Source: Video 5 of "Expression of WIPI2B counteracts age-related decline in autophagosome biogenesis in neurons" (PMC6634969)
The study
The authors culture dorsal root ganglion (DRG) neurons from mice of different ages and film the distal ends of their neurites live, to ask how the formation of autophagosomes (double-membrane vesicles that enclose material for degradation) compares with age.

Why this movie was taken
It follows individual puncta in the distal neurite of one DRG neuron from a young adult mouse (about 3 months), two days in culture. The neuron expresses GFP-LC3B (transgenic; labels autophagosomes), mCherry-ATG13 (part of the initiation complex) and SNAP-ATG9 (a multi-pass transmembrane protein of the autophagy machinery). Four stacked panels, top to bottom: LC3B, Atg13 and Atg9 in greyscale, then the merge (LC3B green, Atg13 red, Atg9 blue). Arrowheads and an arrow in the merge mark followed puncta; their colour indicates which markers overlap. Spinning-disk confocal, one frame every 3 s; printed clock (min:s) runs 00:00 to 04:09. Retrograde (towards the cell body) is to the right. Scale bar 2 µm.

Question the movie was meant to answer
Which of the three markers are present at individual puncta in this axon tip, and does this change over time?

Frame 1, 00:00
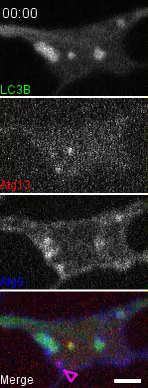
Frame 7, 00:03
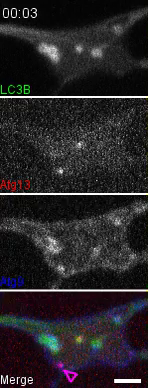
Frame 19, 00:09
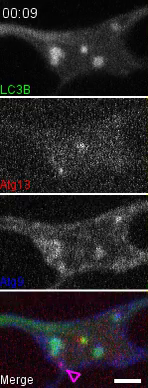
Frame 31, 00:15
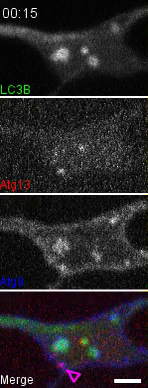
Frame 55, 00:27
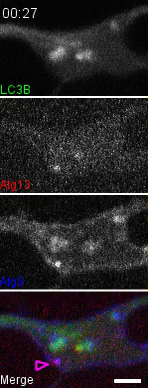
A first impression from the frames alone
An ATG13-ATG9 assembly lasts most of the movie without its own LC3B punctum. Frames: ATG13 and ATG9 coincide here at 00:00 and repeatedly until 04:09, and often move together, yet no distinct LC3B punctum forms on them. Meanwhile the second site, about 1.5-2 µm away in the same cytoplasm, gains faint LC3B soon after ATG13 stands out there. Established: initiation factors are usually transient and come before LC3B lipidation. Inference: the site may be blocked after ULK1-complex and ATG9 recruitment but before WIPI2/ATG16L1. It could instead be a reservoir or reusable platform that does not itself become an autophagosome. The contrast between the two sites matters because whole-cell failure of LC3 lipidation cannot explain it.

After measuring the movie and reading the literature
A stalled autophagosome site, already reported by authors
In one young mouse neuron, a spot carries two autophagosome-starting proteins for about three and a half minutes without gaining the marker LC3B while a spot about 2 µm away does gain it, and this is the "stalled versus productive" example that the authors made the movie to show.

What is not shown comes first. This is one site in one neuron; its identity is firm for 69 of 84 time points (0-204 s), not to 04:09; and neither cause nor mechanism can be tested in this movie.

Autophagosome formation usually begins when ATG13 and its partners gather at a spot and ATG9 vesicles supply membrane; LC3B is then attached as ATG13 leaves. The reader noticed a spot that kept ATG13 and ATG9 without LC3B while another nearby gained LC3B.

The pixels support this. Above local background, ATG13 and ATG9 averaged 78.6 and 98.3 grey levels against 0.5 and 2.4 at matched edge positions, while LC3B averaged 0.2. Even when LC3B was allowed to choose its own best pixel, it beat the null in 0 of 69 frames. ATG13 patterns matched same-time ATG9 (correlation 0.73) better than time-shifted ATG9 (0.61 after one frame, 0.28 after twelve).

Three measurements go against a simple reading. ATG13 is intermittent: above null in 4 of 7 frames at 48-66 s and 0 of 4 at 162-171 s, while ATG9 remains. After 207 s ATG9 fades and the track wanders, so the pair at 246-249 s may be another object. And the second site's LC3B gain, which looked like 14-24 to 48-81, depends on tracking: 22-63 afterwards under one joint rule, but only 10-43 when followed by ATG13 alone. The contrast between sites is real but less clean than it appears.

Elsewhere, 2 of 3 measured ATG13 movies show persistent ATG13 with little or no LC3B, both from aged neurons, and only video 7 has the ATG9 label. No second young-adult movie exists to test.

The finding is the purpose of this movie. Figure 3-figure supplement 1A prints these puncta as stalled #1 and productive #2. The text reports both kinds in one tip at both ages and ATG9 retention on rare stalled events in young neurons. The reader's proposed block before WIPI2/ATG16L1 is untested here; in aged neurons the paper shows both proteins on stalled structures, which argues against it if young sites are alike.

The residue is that ATG13 may come and go on a lasting ATG9 compartment. Repeated ATG13 arrivals are known in mitophagy (PMC8143212). ATG9 sharpness argues against defocus, but other ATG13 spots dim at the same times. With one site and one complete dip, this is a lead only. I score the finding low: real and already published by the authors.

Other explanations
1. Reusable ATG9 compartment with repeated ATG13 visits (about 10%; may describe a stalled site rather than replace it). For: ATG9 stays at 96.5 and 115 through the dips, and ATG9 sharpness barely changes (9.9 and 8.9), so defocus of the whole cell is unlikely. Against: first dip still has 4 of 7 frames above null; second is 4 frames; other ATG13 peaks also dim (50 to 37.5 and 39.7), so loss of ATG13 signal generally is not excluded.
2. A succession of unrelated spots (about 10% before 204 s, about 50% after). For: other ATG13 spots pass nearby; late track jumps. Against: ATG9 above threshold in every frame to 204 s; time-specific ATG13/ATG9 correlation.
3. Overexpression aggregate (about 10%). For: both transfected. Against: endogenous ATG13/ATG9 sites exist in aged terminals, though only rarely in young ones. Not testable in this movie.
4. LC3B below detection, or another ATG8 present: not excluded. The paper finds GABARAPs and LC3A on aged stalled AVs.
5. Bleed-through: unlikely; the second site has ATG13 with almost no ATG9.

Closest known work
Nearest: PMC6634969 (source; opened): same movie, same puncta, same claim. All that is left is that ATG13 dips at this one site instead of being stably maintained.
PMC8143212 (opened): repeated ATG13 arrivals on one mitochondrion in mitophagy; differs in cell type, target and in leading to LC3 coverage.
PMC4987534 (opened): ULK1-complex puncta emerge where ATG9 vesicles align with ER in HEK293 cells; differs in being forming autophagosomes, not LC3-negative persistent sites.
PMC4729957 (search result only): Atg1 complex tethers Atg9 vesicles in vitro.

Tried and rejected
Repeated frames: rejected. Misregistration: corrected. Selection bias in the site track: single-channel peaks give lower ATG13 but the same result. LC3B missed through misplacement: rejected, 0 of 69. My first second-site control mixed tracking rules; repeated, and the LC3B gain is smaller and rule-dependent. Whole-cell defocus for the dips: unlikely from ATG9 sharpness, but general ATG13 dimming is not excluded. Bleaching: cytoplasmic ATG13 falls only 18.5 to 13.0 and the site recovers. Continuity after 207 s: could not be established. Video 1 as clean control: tracker hops.

